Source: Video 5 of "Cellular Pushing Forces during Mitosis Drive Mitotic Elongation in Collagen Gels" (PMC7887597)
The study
The authors embed single human MDA-MB-231 breast cancer cells in 3D type I collagen gels, film them in mitosis, and ask how a dividing cell interacts mechanically with the surrounding matrix.

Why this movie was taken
Other cells were filmed shortly after embedding, before they could spread. This cell was instead kept in the gel for one day, giving it time to spread and act on the collagen before mitosis. Cells were treated with thymidine, released, embedded, incubated for one day with STLC (prometaphase arrest), then washed and imaged by confocal microscopy. No protease inhibitor is mentioned for this movie. Left panel: microtubules (GFP-α-tubulin, green), histones (RFP, red), collagen fibres by reflectance (white). Right panel: matrix displacement map computed by tracking collagen fibres (particle image velocimetry), with black arrows as displacement vectors; it is blank in the first frame. No colour scale is printed. Scale bar 10 µm. Frame interval and total time are not given; the collagen density of this example is not certain.

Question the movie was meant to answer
Does the collagen around a cell that has had a day in the gel move while the cell divides, and if so where, when and in which direction?

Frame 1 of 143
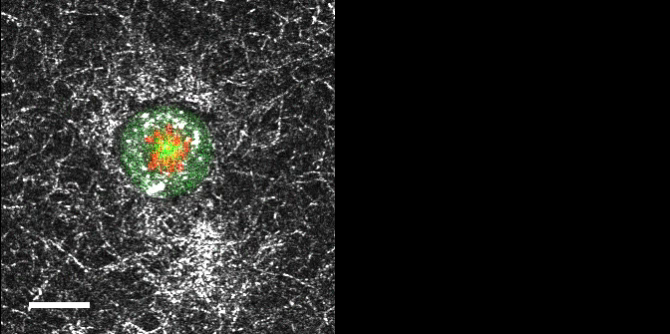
A single MDA-MB-231 cell sits rounded in mitosis, with its spindle still in the monopolar form that STLC produces. Its condensed, histone-labelled chromosomes form a rosette around one central focus of GFP-α-tubulin. STLC blocks the kinesin Eg5, which normally slides antiparallel microtubules apart to separate the two spindle poles. After washout, Eg5 should recover and build a bipolar spindle, allowing the chromosomes to align, anaphase to begin and the actomyosin ring to divide the cell.

The cell is nearly round and about 15 µm wide, as expected when cortical tension and internal pressure rise in mitosis, and no long protrusions are visible in this plane. Reflective specks inside it are probably granules or membranes rather than collagen.

The surrounding collagen is uneven: it is denser above and to the left of the cell and in a broad patch below, with thinner fibres further away. The cell probably gathered this collagen by pulling on it before arrest, though gel heterogeneity is possible. A narrow dark gap along part of the upper border suggests incomplete contact there, perhaps from retraction during rounding or from local proteolysis.

The experiment asks whether this remodelled matrix is pushed outward, pulled inward or left still as the cell divides. The displacement map is blank, so this frame is the starting point for that comparison.

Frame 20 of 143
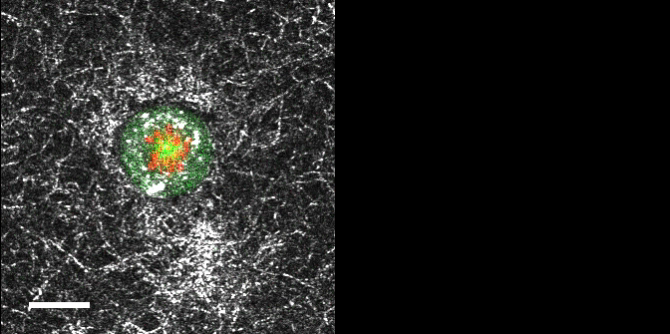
The cell shows no visible change: its chromosomes remain in a rosette around the single tubulin focus, its outline is still round, and the collagen fibres and the gap along its upper border have not moved.

This probably isn't evidence that the cell or matrix was mechanically quiet. Even the small granules in the cytoplasm, which normally jostle within seconds in a living cell, keep the same arrangement, and so does the fine collagen speckle. The movie is therefore most likely holding one recorded time point, with little or no biological time passing. The displacement map is still blank, which fits a reference state with no later image to compare it with. Whether Eg5 has begun to separate the spindle poles, and whether the cell pushes or pulls on the denser collagen around it, can't yet be judged.

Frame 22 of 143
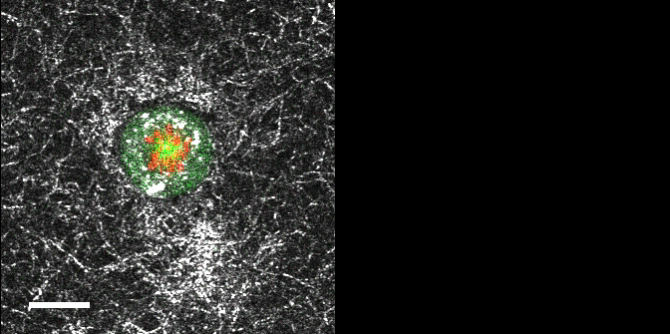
The cell is still in its monopolar arrest, with no visible change: the chromosomes keep the same rosette around a single GFP-α-tubulin focus, with no second spindle pole, and the cell remains round against the same collagen fibres and upper gap.

The cytoplasmic granules and collagen speckle again match the previous frame, so this is most likely still the same held time point rather than a later moment in which cell and matrix were at rest. The displacement map is also still blank. This interval therefore says nothing about how quickly Eg5 recovers after STLC washout, or whether the cell pushes or pulls on the collagen it probably gathered during its day in the gel. The first informative signs would be the tubulin focus splitting or stretching, the chromosomes leaving the rosette, or the nearby fibres shifting together.

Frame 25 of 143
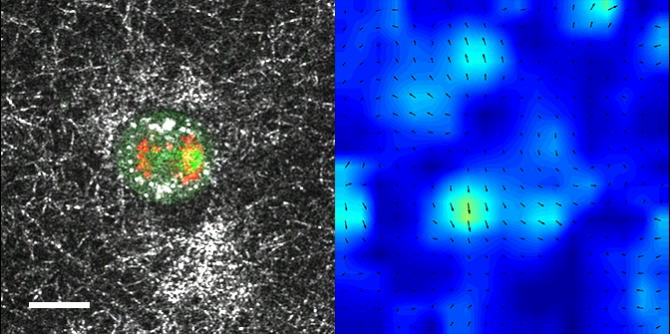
The cell has escaped its monopolar arrest. The rosette has been replaced by two histone-labelled chromosome masses about 7.5 µm apart with tubulin between them, most likely anaphase. Eg5 has presumably recovered and pushed the poles apart, but pole separation and alignment were not captured. Tubulin is much brighter at one mass, perhaps because the spindle is tilted. Small histone signals between the masses could be lagging chromosomes, which are common after Eg5 washout. No furrow is visible, and the cell is at most slightly longer along the spindle. The whole cell has also moved about 1 µm down, toward the dense collagen beneath it.

Collagen around the cell is already displaced outward in nearly every direction, including at both spindle ends, by roughly 0.1–0.2 µm. The displacement map shows only part of this, strongest below and to the upper left. Such an all-round push isn't what axial elongation alone would produce; the cell's shift, a wider cell cross-section or a change of focus could contribute. The altered fibre pattern does suggest a focus shift, and patches far from the cell are probably tracking errors. The abrupt change supports the earlier reading of a held time point.

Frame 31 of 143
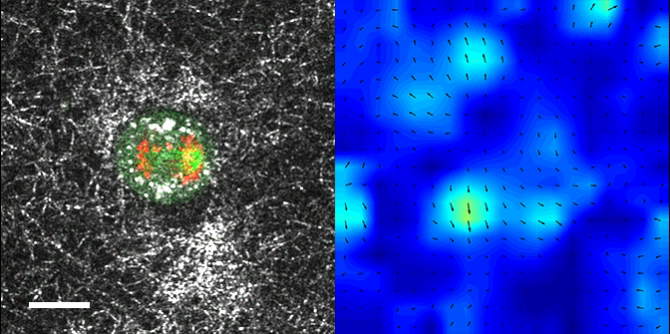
The cell is still in anaphase, with no visible change: the same two chromosome masses sit the same distance apart, no furrow has formed, and the collagen and its displacement vectors are unchanged. The cytoplasmic granules also keep their exact arrangement, so this is most likely another held time point, not a pause in chromosome separation or a matrix that has settled.

The first held image lasted a little over 20 video frames, so if the holds are equal, the whole movie contains only about six real time points. One such step took the cell from a monopole to anaphase. In other cells released from Eg5 inhibition, this usually takes tens of minutes, so this first gap was probably long; the later ones need not be. The mapped collagen displacement would then combine spindle recovery, alignment and early anaphase, and can't be assigned to any one of them. The next real time point should show whether furrowing or elongation adds to the outward movement or reverses it.

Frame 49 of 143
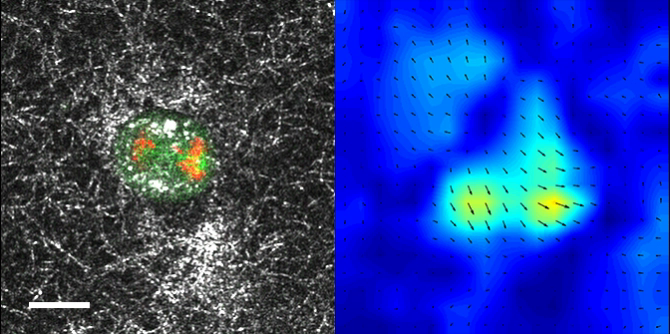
The cell is now elongating along its spindle. The chromosome masses have moved from about 7.5 to nearly 9 µm apart, and the cell has gone from nearly round to about 17.5 by 14.5 µm, with its long axis tilted about 15° toward the lower right. This fits anaphase B, in which antiparallel microtubules slide apart while the polar cortex relaxes. No furrow is visible yet. The left histone mass looks smaller, perhaps from spindle tilt or unequal segregation after STLC.

The displacement vectors have lengthened along the right flank and underside, strongest at the lower right, but the collagen fibres beyond the cell edge have barely moved since the last time point, by about 0.03 µm on average. Their total outward displacement since the first image is still about 0.1–0.2 µm, so the map most likely records displacement from that start. Much of its apparent growth probably comes from fibres returning to a more comparable focus and from granules tracked inside the cell. Elongation has therefore begun with little added push on the matrix, perhaps because the cell first narrows across the axis and fills slack at its ends.

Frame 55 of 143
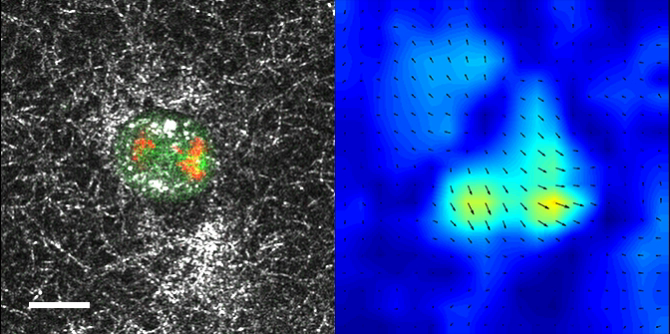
The cell is still in anaphase with no visible change: the two chromosome masses keep their spacing, no furrow has begun, and the cytoplasmic granules, collagen fibres and displacement vectors all match the previous frame. This is most likely another held time point, so it doesn't show that elongation has paused or that the collagen has stopped yielding.

The held map shows that the right-hand field isn't one simple push. Beside and below the advancing end the vectors point away from the cell, but near its upper right shoulder they run toward the lower right, roughly along the surface. Part of that stretch overlies the cell itself, so tracked granules may contribute; otherwise collagen there is being dragged or sheared, or the cell is shifting slightly as a whole. Because the map follows displacement since the first image, its long vectors mean accumulated motion, not a fast step.

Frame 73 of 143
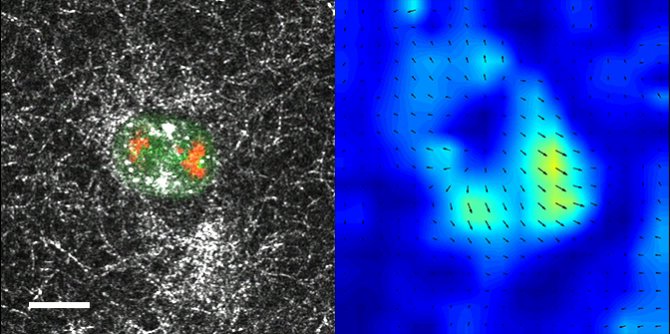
The cell continues anaphase B, and the collagen that moves in this step lies mainly beside the right end of the spindle. The left chromosome mass has moved further left, widening the separation to about 9.7 µm from just under 9, and the cell is now about 18 µm long and slightly narrower across the division axis. Sliding midzone microtubules probably drive this lengthening while the polar cortex yields. No furrow is visible yet. The bright tubulin beside the right mass has faded, perhaps from polar microtubule disassembly or a focus shift.

Fibres along the right flank have shifted outward by roughly 0.05 µm, whereas those at the left end have hardly moved. The strongest mapped displacement has passed from the lower right to the cell's right edge, where granules may inflate it, and a new patch at the left end points away from the cell. That left patch mostly reflects displacement built up earlier. Motion beneath the cell looks weaker on the map, but the fibres there have not moved back, so this isn't evidence of elastic recoil.

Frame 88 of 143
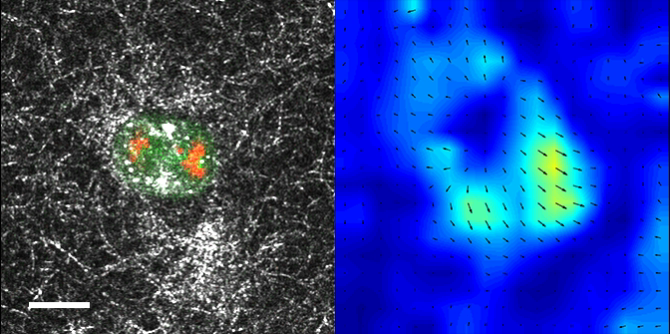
The cell remains in anaphase B with no visible change. Its two chromosome masses keep their separation, no furrow has begun, and the cytoplasmic granules, collagen fibres and displacement vectors all match the previous frame. This is most likely another held time point, so it doesn't show that elongation has stopped or that the collagen has reached equilibrium.

The held map does show how local the deformation is. Beyond the right end of the cell, outward motion fades within roughly 7 µm, about half a cell width, as expected when one cell loads a compliant fibre network. Part of the strong right-hand field, however, lies inside the cell's outline, where the tracking probably follows reflective granules carried along with the cytoplasm. Collagen below the cell still shows outward displacement, with no inward pull toward the equator that might accompany furrowing in a cell attached to its matrix.

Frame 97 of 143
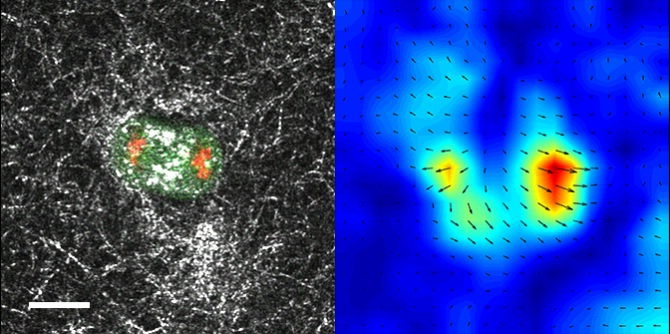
Anaphase B continues: the two chromosome masses have moved from about 9.7 to 11.3 µm apart and are now flatter bars across the spindle axis. The cell has become more capsule-shaped, about 19 by 12.5 µm. Its upper flank dips inward by about half a micrometre near the equator, possibly the first sign of furrowing; the lower flank doesn't. Midzone sliding probably drives chromosome separation, while cortical tightening around the equator may help push cytoplasm toward the poles. Reflective granules, until now mostly outside the spindle, have entered the space between the chromosome masses, probably as the spindle clears or by transport along midzone microtubules.

Collagen now moves outward at both ends within the same step, by roughly 0.03–0.05 µm, bringing the total to about 0.15 µm at each end. The opposed directions favour axial pushing over uniform drift. The mapped peaks lie at the cell's edges, where granules may inflate them, and the right-hand vectors now lie closer to the division axis. Collagen beside the narrowing flanks shows no clear inward pull, suggesting weak coupling there. The leftward field far away at the lower right isn't matched by the fibres there and is probably a tracking error at the image border.

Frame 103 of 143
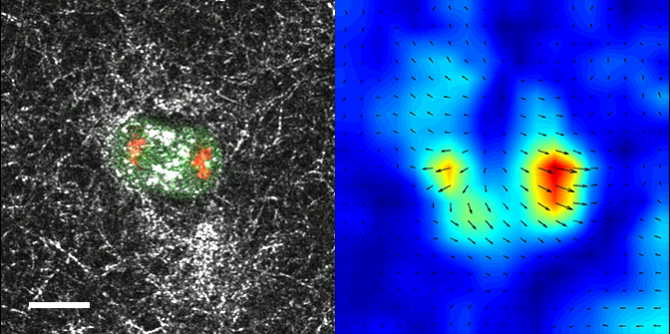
The cell remains in late anaphase with no visible change: its two chromosome plates keep their separation, the shallow dip in its upper flank is no deeper, and the granules, collagen fibres and displacement vectors all match the previous frame. This is most likely another held time point, so it doesn't show that midzone sliding has stopped or that the collagen has relaxed.

The held map shows how unevenly the cell loads its surroundings. Displacement peaks at the two polar edges, while it stays low just above the equator. The gap seen there at the start could mean poor contact, but that region also lies between collagen moving apart to either side, where little net motion is expected. Below the left flank, collagen still shows outward displacement despite the cell's narrowing. It was already displaced by the start of anaphase and hasn't returned, so it is probably a remnant of earlier pushing.

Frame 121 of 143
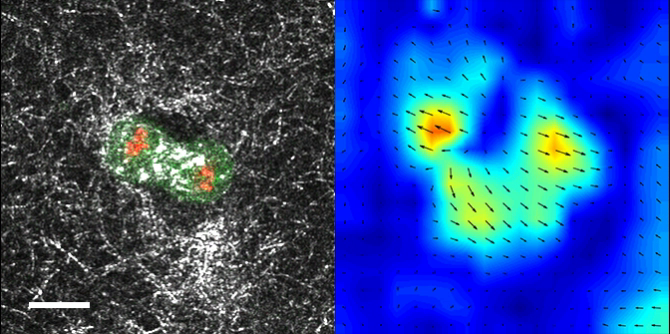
The cell has begun cytokinesis while still elongating, and the collagen that moves in this step lies mainly beyond its left pole. A furrow now indents the upper flank and, more weakly, the lower one; the cell is about 22 µm long and its chromosome masses are about 13 µm apart. An actomyosin ring is probably constricting the equator and driving cytoplasm into the polar lobes, adding to midzone sliding. The division axis has also tilted further toward the lower right, from about 12° to 27°. The left histone mass now looks larger than the right, the reverse of before, so their inequality more likely reflects spindle tilt through the image plane than unequal segregation.

Fibres beyond the left pole have shifted a further 0.08 µm or so toward the upper left, matching the stronger left peak, which lies at the cell edge. The right peak still points outward, but fibres there have hardly moved, so it mainly records earlier displacement.

Dark gaps beside the narrowing flanks suggest the furrow withdraws from the collagen rather than pulling it far inward. Below the cell the map looks stronger, yet the fibres have slid sideways to the right by about 0.04 µm, and those under the left flank have moved back toward the cell by a similar amount, perhaps relaxing as the flank withdraws.

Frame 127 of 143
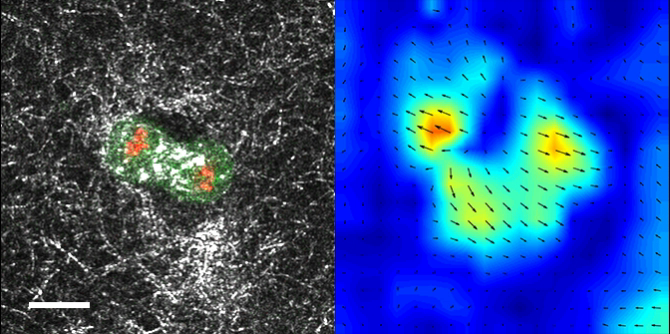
The cell is still in early cytokinesis with no visible change: the furrow is no deeper, the chromosome masses keep their spacing, and the granules, collagen fibres and displacement vectors all match the previous frame. This is most likely another held time point, so it doesn't show that the actomyosin ring has stalled or that the collagen has stopped yielding.

The held map shows that motion below the cell isn't simply outward. Collagen under the left lobe is displaced down, but further along the underside the vectors turn toward the lower right, partly parallel to the tilted division axis. That collagen is probably being dragged or sheared as well as pushed, perhaps through adhesion to the right lobe or as the cell rotates. The right peak also sits at that lobe's upper shoulder, just inside the cell edge, rather than at its tip, so the mapped displacement at the two poles isn't symmetrical. Next to the upper furrow collagen shows little net motion, so there is still no sign that the ring pulls matrix inward there.

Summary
An MDA-MB-231 cell released from STLC rebuilds a bipolar spindle, separates its chromosomes, lengthens and begins to cleave, while collagen beside its poles is displaced outward. The movie holds six time points, starting at frames 1, 25, 49, 73, 97 and 121; their real spacing is unknown, so only frame numbers can be given.

At frame 1 the cell is round, about 15 µm wide, with a monopolar chromosome rosette. By frame 25 two chromosome masses lie about 7.5 µm apart and the whole cell sits about 1 µm lower. Eg5 recovery presumably made the spindle bipolar, unseen between time points. Anaphase elongation is evident by frame 49, and the masses reach about 11.3 µm apart by frame 97, when the upper flank first dips. By frame 121 a furrow indents the cell, now about 22 µm long, with masses about 13 µm apart. Cytokinesis is not completed.

Midzone microtubule sliding probably drives early elongation, with the actomyosin ring later pushing cytoplasm poleward.

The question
Yes, collagen moves, mainly outward. The map follows displacement since the first frame, so a strong patch is not necessarily new motion. By frame 25 fibres are already displaced about 0.1–0.2 µm outward nearly all round the cell, half or more of the final amount near the poles. Almost nothing is added by frame 49. Fibres then move outward at the right end by frame 73, at both ends by frame 97, and mainly beyond the left pole by frame 121, by roughly 0.03–0.08 µm per step. The total near the poles averages about 0.2–0.3 µm. No strong inward pull appears at the equator; fibres under the left flank move back by only about 0.05 µm at frame 121. In another cell of this study (Movie 1), collagen beside the equator moved inward by about 0.5 µm, so such a pull would have been detectable.

The movie answers partly: opposed polar motion during elongation is supported, but it is small, and much of the displacement arose before the first anaphase image. That early part isn't explained by elongation, and a focus shift may contribute. There is one cell and one plane, and granules inflate the mapped peaks at the cell edge.

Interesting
1. Reflective granules, mostly peripheral up to frame 73, fill the space between the chromosome masses by frame 97 and remain there at 127. Organelles may enter as the spindle clears, or be transported there. In HeLa cells mitochondria move to the furrow along microtubules, unlike lysosomes [PMC3749163]. The redistribution is fairly certain, its cause and the granules' identity are not. Test: label mitochondria, endosomes, lysosomes and lipid droplets, and inhibit dynein or kinesins.

2. The division axis tilts from about 4° at frame 25 to 12–15° at frames 49–97 and 27° at frame 121, while collagen below moves partly parallel to it. Uneven matrix resistance or adhesion might steer the cell. The tilt is clear; a mechanical cause is a guess. Test: image in 3D, and soften or cut collagen by laser on one side.

3. Small histone signals lie between the masses at frame 25, and one stays near the right mass until frame 73. Lagging chromosomes after Eg5 release are possible, but confidence is low. The left mass looks smaller from frame 25 to 97 and then larger at 121, so the inequality is probably spindle tilt, not missegregation. Test: volumetric imaging with kinetochore labels, compared with cells dividing without STLC.

